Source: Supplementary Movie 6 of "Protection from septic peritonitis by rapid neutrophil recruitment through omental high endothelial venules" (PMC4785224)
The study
The authors ask how neutrophils get from the blood into the abdominal cavity. They film the surgically exteriorized omentum of living, anaesthetised mice, and use blocking antibodies to test which adhesion molecules are involved. Milky spots are immune cell clusters in the omentum; they contain high endothelial venules (HEVs), specialized postcapillary venules that carry peripheral node addressin (PNAd).

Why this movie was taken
It is the PNAd-blocking condition in a set of antibody treatments. It shows, at high magnification, an HEV in a TNFα-inflamed milky spot of a LysM-eGFP mouse given 50 µg of labelled MECA-79, an anti-PNAd antibody. This blocking dose also marks the HEV (red; orange in the frames). Neutrophils are bright green; macrophages in this reporter line have dim GFP. Single panel. The printed clock runs from 00:00 to 10:00, probably min:s, over 151 frames (then about 4 s apart); the time since TNFα is not stated. Scale bar 30 µm.

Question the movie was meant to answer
How do neutrophils behave in and around an HEV when PNAd is blocked?

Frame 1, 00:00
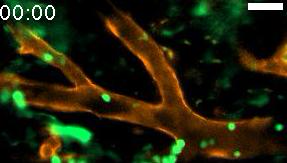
The omentum's milky spots are immune clusters whose HEVs let leukocytes leave the blood. In lymph node HEVs, PNAd is a set of sulphated sugars on endothelial glycoproteins that L-selectin grips, so that cells tether and roll; chemokine-activated integrins then arrest them before they cross the wall. TNFα inflames the endothelium and typically adds other adhesion molecules, including E- and P-selectin and ICAM-1. The experiment asks how much neutrophil capture here still depends on PNAd once MECA-79 covers it.

The antibody has reached its target: it outlines a branched HEV, with two larger limbs roughly 20 µm wide and a narrower third joining a broader trunk, probably as tributaries in a converging venous network. Labelling shows that PNAd is present and bound, but not that every site is blocked. Only a handful of neutrophils lie within the vessel outline, well separated and mostly round, some beside the wall. A dimmer, irregularly shaped cell at the wall of the side limb may be attached and spread. That fits sparse capture, but one frame cannot separate rolling, arrested and passing cells. Bright neutrophils are packed just below the junction, beyond the labelled wall. They could be in tissue, or inside a joining vessel that carries little label; their round shapes suit the second. Dimmer cells in the surrounding tissue are probably macrophages, although out-of-focus neutrophils could look similar.

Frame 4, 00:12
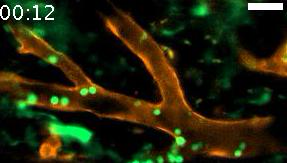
Neutrophils are still interacting with the HEV wall despite MECA-79 labelling, mostly by rolling. Discrete round cells advance from the limbs toward the trunk, supporting the converging-venule reading. Likely matches between frames give about 4–8 µm/s, though similar neighbours make some identities uncertain. Freely flowing cells would usually cross this field within one 4 s interval. One neutrophil in the smallest limb moves only about 5 µm in 12 s and is overtaken, so its adhesion is stronger: slow rolling, or near-arrest.

Remaining tethers could be P- or E-selectin binding PSGL-1, or PNAd the antibody missed; the frames cannot distinguish them. More cells now occupy the lower limb, but arrivals fluctuate and no untreated vessel is shown for comparison.

The round cells packed below the junction rearrange within seconds, too fast for typical tissue crawling, so many are probably inside a joining, weakly labelled vessel. No neutrophil visibly crosses the wall.

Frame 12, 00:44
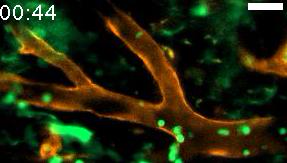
Neutrophils are using a range of adhesion strengths while PNAd is labelled. The smallest-limb cell that seemed nearly arrested was only pausing: assuming it is one cell throughout, it jumps about 15 µm within 4 s, holds for about 12 s, jumps again, pauses near the branch point, then leaves. Such stop-and-go movement suggests bonds that form and fail, so this cell did not settle into lasting arrest.

Others hold better. The round neutrophil at the wall corner where the lower limb meets the trunk stays attached for all 32 s but edges about 3 µm up the wall, which suggests slow crawling. The dim, irregular cell in the side limb also moves, about 5 µm away from the wall it started on. Another, low in the trunk, creeps about 7 µm while neighbours pass. Integrins probably hold them and would not require free PNAd: in cremaster venules LFA-1 mediates firm adhesion and Mac-1 the crawling that follows (PMC3603207).

The changing cells below the corner now line up toward the trunk, strengthening the case for a joining vessel. The limbs hold fewer cells, probably from fluctuating arrivals. No neutrophil visibly crosses the wall.

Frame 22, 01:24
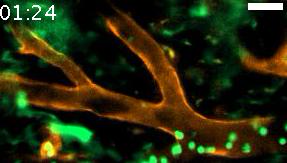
Neutrophil traffic has shifted toward the side of the trunk fed by the weakly labelled vessel. Round cells line up at its mouth and along the adjoining lower trunk wall, while the labelled limbs have almost emptied of bright cells. Blood from a tributary tends to keep to its own side after a junction, which could explain this grouping. Sustained arrivals support the joining-vessel reading, but do not show where each cell first tethered.

Adhesion still ranges from brief to stable. The corner neutrophil has now held for about 72 s while advancing roughly 6 µm in all, so it is probably crawling on integrins rather than fixed in place. In the side limb, the dim cell moves another 8 µm or so across the labelled outline toward the opposite wall, at a pace that also fits crawling; it may be on the inner or the outer face of the endothelium. A bright lower-limb cell moves only about 4 µm in 12 s, then apparently releases and disappears downstream. A trunk cell holds for at least 20 s before leaving, and the earlier creeper probably speeds up and exits. PNAd labelling therefore has not prevented slowing, holding or crawling, though many contacts fail. No neutrophil visibly crosses the wall.

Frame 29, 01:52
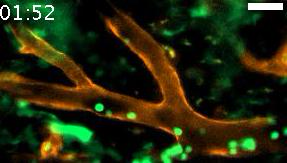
Neutrophils are now collecting at the mouth of the weakly labelled vessel. One bright cell there stays in place as others close in behind it, and by 01:52 they form a packed clump. Held cells probably obstruct followers or catch them by cell–cell tethering, in which neutrophil L-selectin binds PSGL-1 on a neighbour; that would bypass endothelial PNAd. Similar grouping occurs in the trunk, where several cells hold side by side for about 20 s before rearranging.

The corner neutrophil has held for about 100 s and advances another 2–3 µm up the wall and across the mouth of the lower limb. Its smooth, steady path favours crawling over a simple change of shape. In the side limb, the dim cell reaches the wall opposite the one it started from, so it has walked across the vessel's face rather than being carried by flow. In the lower limb, another dim cell creeps about 7 µm in 20 s, and two bright cells appear by 01:52, so the earlier emptying was a lull in arrivals. A smallest-limb cell still rolls by at roughly 6 µm/s. No neutrophil visibly crosses the wall.

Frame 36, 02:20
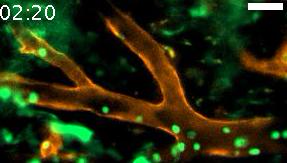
A neutrophil has just arrived from what is probably a feeding capillary and slowed inside the PNAd-labelled HEV. About 16 µm long beside the smallest limb, it passes through the tapered spur, then rounds up and moves only about 1–2 µm in the last 4 s. Neutrophils typically stretch in capillaries narrower than themselves, then recoil and meet the wall where the vessel widens. Motion during scanning may exaggerate the length. Entry from tissue is less likely, since about 14 µm in 4 s is far too fast for crawling. Whether this slowing becomes arrest is not yet clear.

The clump at the weakly labelled mouth has loosened, while single cells spread along the trunk, so much of that grouping was reversible. The corner neutrophil, now held for about 128 s, drifts another 3 µm upstream, strengthening the crawling reading. A dim lower-limb cell holds for at least 20 s, and a fresh group enters behind it. No neutrophil visibly leaves the HEV through its wall.

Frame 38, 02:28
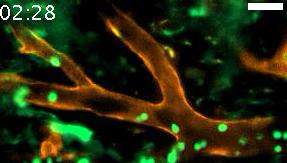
The neutrophil that entered the smallest limb did not settle into arrest, but kept slowly rolling. It covers about 4 µm in the first 4 s and about 10 µm in the next, slightly elongated and close against the PNAd-labelled wall. Such uneven advance suggests bonds too short-lived to hold it against flow. A lower-limb cell behaves similarly: it nearly pauses, then jumps about 14 µm in 4 s.

Farther along the lower limb, the dim held neutrophil stays put while a bright one joins it and remains beside it, whereas three nearby cells seen at 02:24 are gone 4 s later. A neighbour may promote capture, by cell–cell tethering or by slowing local flow, but both cells could also be gripping the same adhesive patch.

The corner neutrophil, held for about 136 s, looks more tapered, which modestly supports polarization and crawling. The clump at the weakly labelled mouth briefly repacks around a stationary cell, so grouping there recurs. No neutrophil visibly crosses the wall.

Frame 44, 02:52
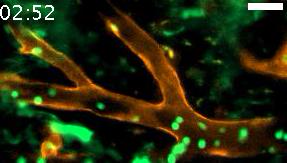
Neutrophils entering the smallest limb now show two outcomes. The earlier roller accelerates, covering about 7, 11 and then 21 µm in successive 4 s steps, and is gone by 02:44, so its bonds were probably failing as it met faster flow near the junction. A second neutrophil appears at the spur, stretched along the wall, then holds near its entry point for at least 8 s and rounds up, strengthening the feeding-capillary reading.

Long-lived adhesion persists elsewhere. The corner neutrophil has held for about 160 s and crawled roughly 14 µm in all, while others touch it and leave. In the side limb, the slow crawler now lies along the far wall, heading away from the trunk. It has swollen and brightened where its GFP merges with the PNAd label, so it is in or on the endothelium at the focal plane, though which side is not resolved. The dim lower-limb cell's bright companion was gone within 4 s, yet the dim cell stays, drifting about 3 µm upstream, consistent with integrin-dependent crawling. Neighbour contact alone therefore does not secure capture: a cluster entering the lower limb also breaks up after about 8 s. Cells again pack the weakly labelled mouth. No neutrophil is seen to emerge outside the wall.

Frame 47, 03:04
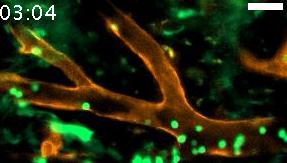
Neutrophils entering the smallest limb can now hold as well as roll through. The second arrival moves less than about 1 µm in 12 s, giving about 20 s near its entry point, so firm arrest is more likely. The corner neutrophil remains attached for a total of about 172 s and creeps on by about 1 µm, although its latest neighbour leaves within 4 s. Blocked PNAd evidently does not rule out lasting, probably integrin-mediated adhesion.

Adhesion can still fail late. The dim lower-limb neutrophil holds until 03:00, then apparently slips about 10 µm downstream by 03:04, so its earlier crawling did not guarantee retention. Upstream, what looks like one bright neutrophil rolls close along the lower wall, covering about 15, 7 and 19 µm in successive 4 s steps.

In the trunk, cells bunch around a slow neutrophil at 03:00 and separate 4 s later, another brief grouping. A neutrophil also lodges at the wall tip beside the weakly labelled mouth, too recently to call arrested. No neutrophil visibly crosses the wall.

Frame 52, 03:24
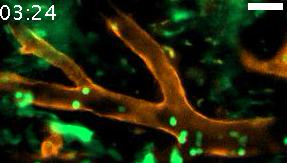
A neutrophil that looked firmly arrested has let go, so the earlier reading of the smallest-limb cell now looks too strong. It stays near its entry point until 03:16, about 32 s in all, then covers roughly 21 and 34 µm in the next two 4 s steps and reaches the junction. Its remaining bonds probably failed together, and its acceleration suggests few new tethers formed in faster flow. Chemokine signals may not have activated its integrins enough; PNAd blockade could contribute, but without an untreated vessel this is a guess.

Other cells show the same range of grip. The corner neutrophil holds for a total of about 192 s and drifts another 3 µm, again consistent with integrin-dependent crawling. A lower-limb cell rolls only about 14 µm in 12 s, and a lower-wall trunk cell holds for 12 s, then apparently rolls off. The wall-tip cell is lost by 03:16, yet others occupy its place by 03:20, suggesting a sticky or sheltered site. No neutrophil visibly crosses the wall.

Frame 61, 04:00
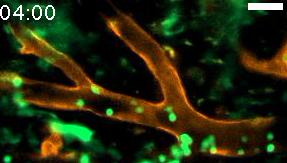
Two more neutrophils have gone from rolling to holding in the upper part of the HEV, so capture onto PNAd-labelled wall continues. One, probably the roller already in the lower limb, covers about 25 µm by 03:28, then stops past the smallest limb's junction and creeps only 2–3 µm over the next 32 s. It stays round, so this is adhesion without obvious spreading. The other leaves the smallest limb at roughly 5 µm/s, slows to about 2 µm/s, and is held against the wall from 03:52 to 04:00. It lies elongated along the endothelium, which could be early flattening or drag by flow, and 8 s is too short to call arrest. A fall in speed before stopping fits selectin-type rolling giving way to integrin grip.

The corner neutrophil has now crawled about 22 µm in 228 s, close to 6 µm/min, in small steady steps that carry it across the mouth of the lower limb toward the side limb. Outside the HEV, a bright, elongated cell, probably a neutrophil, moves about 10 µm through the tissue toward the side limb's outer wall, far too slowly for blood flow; where it left the blood was not seen. The wall-tip site beside the weakly labelled mouth regains a clump, supporting a sticky or sheltered spot. No neutrophil visibly crosses the wall.

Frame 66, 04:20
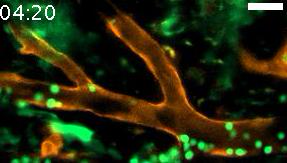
Neutrophil adhesion proves reversible even after minutes of crawling. The corner neutrophil, now in the trunk near the side-limb junction, stays attached until 04:08, after about 24 µm of steady progress. It then appears to move about 7 and 17 µm in the next two 4 s steps, joining a short file rolling along the opposite PNAd-labelled wall. Its integrin bonds may have weakened, or passing cells may have dislodged it; loss of PNAd support is possible but untested. The round cell newly held past the smallest limb also leaves by 04:12.

The side-limb crawler dims at the far end of the labelled wall, after roughly 35–40 µm in a little over 4 min. It may have left the focal plane, moved on along the vessel or gone through the wall; nothing is seen emerging.

The cell just below the smallest limb now looks better held, for about 28 s, drifting about 3 µm upstream. It has rounded up, so its earlier elongation was probably drag rather than lasting flattening.

Capture continues upstream: a small cell holds on the lower-limb wall for 16 s, and a bright arrival meets it at 04:20. The clump at the weakly labelled mouth breaks into a file along the lower trunk wall as more cells line up behind.

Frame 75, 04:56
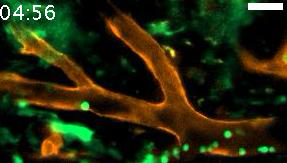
Neutrophil bonds keep failing while new arrivals dwindle, leaving the labelled limbs nearly empty of bright cells by 04:56. The cell below the smallest limb, which had seemed better held, lasts at least 32 s in total, is probably about 5 µm downstream by 04:32, and is gone by 04:40.

A pair in the lower limb shows unequal grip. The smaller cell, probably the one held earlier, separates by 04:40 and travels about 26 and 28 µm in the next two 4 s steps. Its bright partner stays until 04:48, about 24 s, then rolls some 25 µm in 8 s. Separate release suggests each cell's own wall bonds mattered, although the departure of one may have exposed the other to more flow.

A dimmer cell at the upstream lower-limb wall has kept exactly the same place since the movie began, while bright cells come and go beside it. It is probably a tissue or wall-associated cell rather than a captured neutrophil. Supply from the weakly labelled vessel thins, and the packed mouth becomes a spaced file with only brief regrouping along the lower trunk wall. No neutrophil visibly crosses the wall.

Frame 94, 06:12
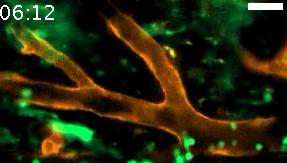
A dim neutrophil in the trunk now gives another candidate for slow luminal crawling. It moves only about 7 µm in 76 s, diagonally upstream toward the PNAd-labelled side wall, and brightens as it gets there. That is roughly 6 µm/min, the pace the corner neutrophil kept, and far slower than rolling. It may be travelling round the curved wall into the focal plane, although a cell in tissue over or under the vessel could look similar.

The lull ends on one side only. After a sparse stretch, neutrophils pour from the weakly labelled vessel: by 06:00 a clump sits at the wall tip with a file trailing along the lower trunk wall, and by 06:12 the file has broken up while the clump straddles the mouth. The labelled limbs stay almost empty, so their supply varies independently.

Far up the lower limb, a newcomer slows from about 7 µm to 2 µm per 12 s near the dim cell that never moves. Outside, the bright tissue cell reaches the side limb's outer wall by about 05:30, having covered some 40 µm at roughly 13 µm/min, then dims where it overlaps the vessel edge. Perivascular cells thus travel toward an HEV as well as away from it. No neutrophil visibly crosses the wall.

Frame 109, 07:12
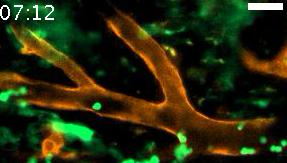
The trunk crawler reaches the PNAd-labelled side wall and turns. It pauses against the inner side of the wall until about 06:36, then travels about 5 µm downstream along it by 07:12, a pace close to its approach. That suggests it is still crawling in a new direction, although flow dragging on a weakening grip would also carry it downstream. It stays attached and dims as it goes, probably by leaving the focal plane.

In the lower limb, an arrival holds beside the dim, immobile cell from about 06:40 to 06:52, then probably rolls off at roughly 3 µm/s. At the weakly labelled mouth, the clump disperses, but one neutrophil has held the wall tip since 06:52 and lengthens along it, while others pack behind it again.

Outside the HEV, a probable neutrophil near the trunk elongates and moves about 8 µm toward the trunk wall, mostly after 06:40, consistent with tissue crawling; its exit route was not seen. No neutrophil visibly crosses the wall.

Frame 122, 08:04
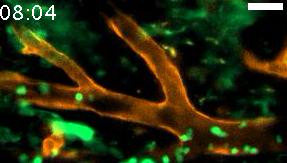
Neutrophils keep gaining footholds on PNAd-labelled endothelium, with grips of very different duration. The side-wall trunk cell moves only 2–3 µm farther, stretches along the wall around 07:20–07:28, then holds for at least 36 s and ends centred on the wall line. Firm integrin adhesion, probably with some spreading, fits, and it could be preparing to cross; overlap with a curved wall would look the same, and no part of it emerges outside.

On the lower trunk wall, two neutrophils settle by 07:20 and scarcely move for the rest of this interval, while others roll past. The wall-tip neutrophil has now held for about 72 s, lengthened along the wall, the clearest sustained change of shape at the mouth. In the lower limb, a bright cell rolls about 12 µm by 07:20, stops for at least 28 s, and is gone by 07:56; a dimmer newcomer holds from 07:28.

The weakly labelled mouth loosens and refills, sending short files down the trunk. In tissue, the crawling neutrophil pushes out a long extension from about 07:44, aimed at the trunk's outer wall and almost touching it by 08:04.

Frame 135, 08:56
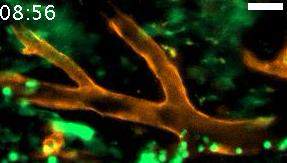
The neutrophil proposed as a candidate for crossing does not cross. It eases about 2–3 µm back from the PNAd-labelled side wall into the trunk, dims from 08:12 and is lost by 08:56, so it probably slipped out of focus or let go.

Farther down the same wall, movement runs the other way: the tissue neutrophil's extension meets the outer wall at about 08:20, and by 08:40 its signal has merged with the label there. The GFP that brightens at this spot therefore came, at first, from outside the HEV.

Lasting adhesion continues. One lower-trunk-wall neutrophil drifts only 3–4 µm downstream, making about 96 s in all; its neighbour holds for nearly 90 s and leaves by 08:56. In the lower limb, the dimmer newcomer crawls about 5 µm upstream by 08:28 and meets a bright cell creeping the opposite way; they overlap by 08:40 and identities blur, leaving one elongated cell by the upper wall. At the mouth, the long-held wall-tip cell shrinks to a faint patch on the wall line by about 08:44, from flattening, lost focus or departure.

The weakly labelled mouth packs by 08:20, releases a file along the lower wall, then refills behind it, so jamming there remains cyclic.

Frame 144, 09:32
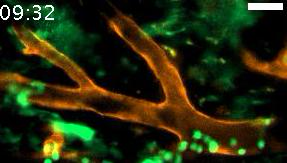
Neutrophils keep holding on MECA-79-labelled endothelium late in the movie. The lower-trunk-wall cell drifts only about 2–3 µm farther downstream, making roughly 132 s of firm, probably integrin-mediated adhesion. A second cell stays just downstream from 09:12, and a bright one stays upstream from 09:20, both too recent to call lasting arrest.

Where the tissue neutrophil merged with the opposite side wall, the GFP signal bulges 2–3 µm to the luminal side around 09:04–09:12, then tightens onto the wall line by 09:28. Passage from tissue into the lumen would give this sequence, and such reverse migration has been seen in cremaster venules (PMC4504024). But a separate luminal cell arresting there, or a cell lying over a curved wall as the focal plane shifts, would look the same, so no crossing is established.

In the lower limb, the elongated upper-wall cell advances only 2–3 µm downstream and stays attached. By 09:28 a bright neutrophil overlaps the dim, immobile cell, perhaps a new capture there, while another had passed mid-limb within seconds. The weakly labelled mouth packs by 09:12, then sheds cells farther into the trunk.

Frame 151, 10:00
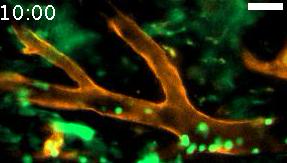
Neutrophils go on rolling and holding on PNAd-blocked endothelium to the end of the movie. The lower-trunk-wall cell finally lets go after about 136 s: it apparently slides about 12 µm between 09:36 and 09:40, then holds at its new place for 20 s, so a failed grip can be followed by recapture. The bright cell upstream of it keeps its place for about 40 s while others crowd around it.

The possible new capture far up the lower limb did not last: the bright cell probably rolls off by 09:40, covering about 28 µm in 4 s. Beside it, the elongated upper-wall cell moves roughly 6 µm downstream and is still attached at 10:00, a pace that fits crawling. Mid-limb, fresh arrivals follow, one advancing about 4 and then 10 µm per 4 s. The weakly labelled vessel keeps feeding a file along the lower trunk wall.

The side-wall GFP signal rounds up and brightens on the wall line, neither returning to tissue nor joining the flow. Across 10 min no outward crossing is visible, though one focal plane could miss it. PNAd is therefore not needed for every contact, but whether blocking it reduced capture requires an untreated vessel.

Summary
In this TNFα-inflamed milky spot, blood converges through PNAd-labelled limbs, and probably a weakly labelled vessel, into a broader HEV trunk. Despite MECA-79, neutrophils rolled at roughly 4–8 µm/s, paused, arrested, crawled or released throughout. P- or E-selectin, or PNAd left uncovered, probably supports the tethers, and integrins the longer holds.

One neutrophil at the trunk corner crawled about 24 µm at close to 6 µm/min until 04:08, then let go. Another walked across the side limb and along its far wall, fading by about 04:20. A cell in the smallest limb held about 32 s before accelerating away by 03:24. A trunk cell approached the side wall by 06:12, turned and stretched along it around 07:20, but was lost by 08:56 without crossing. A lower-wall cell held from 07:20 to 09:36, about 136 s, then slid 12 µm and held again. From 01:52, neutrophils repeatedly packed at the weakly labelled mouth and dispersed into files along the trunk. Arrivals through the labelled limbs came in waves, with lulls around 01:24 and from about 05:00 to 06:50. In tissue, one cell reached the side limb's outer wall by about 05:30 and another the trunk's by 08:40. No outward crossing was visible.

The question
Partly. With PNAd labelled at a blocking dose, neutrophils still enter the HEV, roll, cluster, crawl and sometimes hold for minutes, but most contacts are brief and many holds fail. Stop-and-go rolling shows at 00:12–00:44, long crawling at the corner from the start to 04:08, late release at 03:16–03:24, and long holds at 07:20–09:36. No neutrophil visibly leaves through the wall, although ten minutes in one focal plane could miss this.

The movie therefore argues that free PNAd is not needed for every contact, provided the block is near complete. Alone, it cannot show whether blockade reduced capture, sped up rolling or weakened arrest, because no untreated or control-antibody vessel is shown. A companion movie with only a low labelling dose (Supplementary Movie 3) points to a loss: there bright cells cover roughly a fifth of the HEV outline, against about 4% here. Its depth projection and different TNFα treatment inflate that contrast by an unknown amount. In IL-1β peritonitis, 50 µg of MECA-79 also lowered neutrophil numbers in the peritoneum compared with a 3 µg labelling dose (PMC11196655).

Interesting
1. Neutrophils jam and disperse repeatedly at the weakly labelled mouth (01:52, 06:00, 07:12, 08:20, 09:12). Sheltered flow, a sticky patch or L-selectin–PSGL-1 tethering between neutrophils could cause this. The recurrence is clear; the cause is not. Flow mapping and blocking PSGL-1 or L-selectin would help.

2. Several neutrophils crawl for minutes without a visible exit, and the corner cell then releases. Integrin grip may be reversible when exit signals are too weak. Crawling is well supported; a cause involving PNAd is a guess. Blocking Mac-1 or LFA-1 separately, with 3D tracking beside control-antibody vessels, would test it.

3. Neutrophil numbers do not follow MECA-79 brightness: the well-labelled side limb shows one crawler and almost no passing cells, while cells line the trunk beside the weakly labelled inlet. Supply may matter more than local PNAd, or other ligands may dominate there. I am moderately sure of the pattern, less so of its meaning. Measuring cell flux and staining for P-selectin, E-selectin and ICAM-1 would separate these.

4. A tissue neutrophil reaches the trunk's outer wall by 08:40, and GFP then appears on the luminal side of that wall at 09:04–09:12. Reverse migration into the vessel is possible, but a luminal cell arresting at the same place is at least as likely. A z-stack with a junction label and a blood tracer would decide.

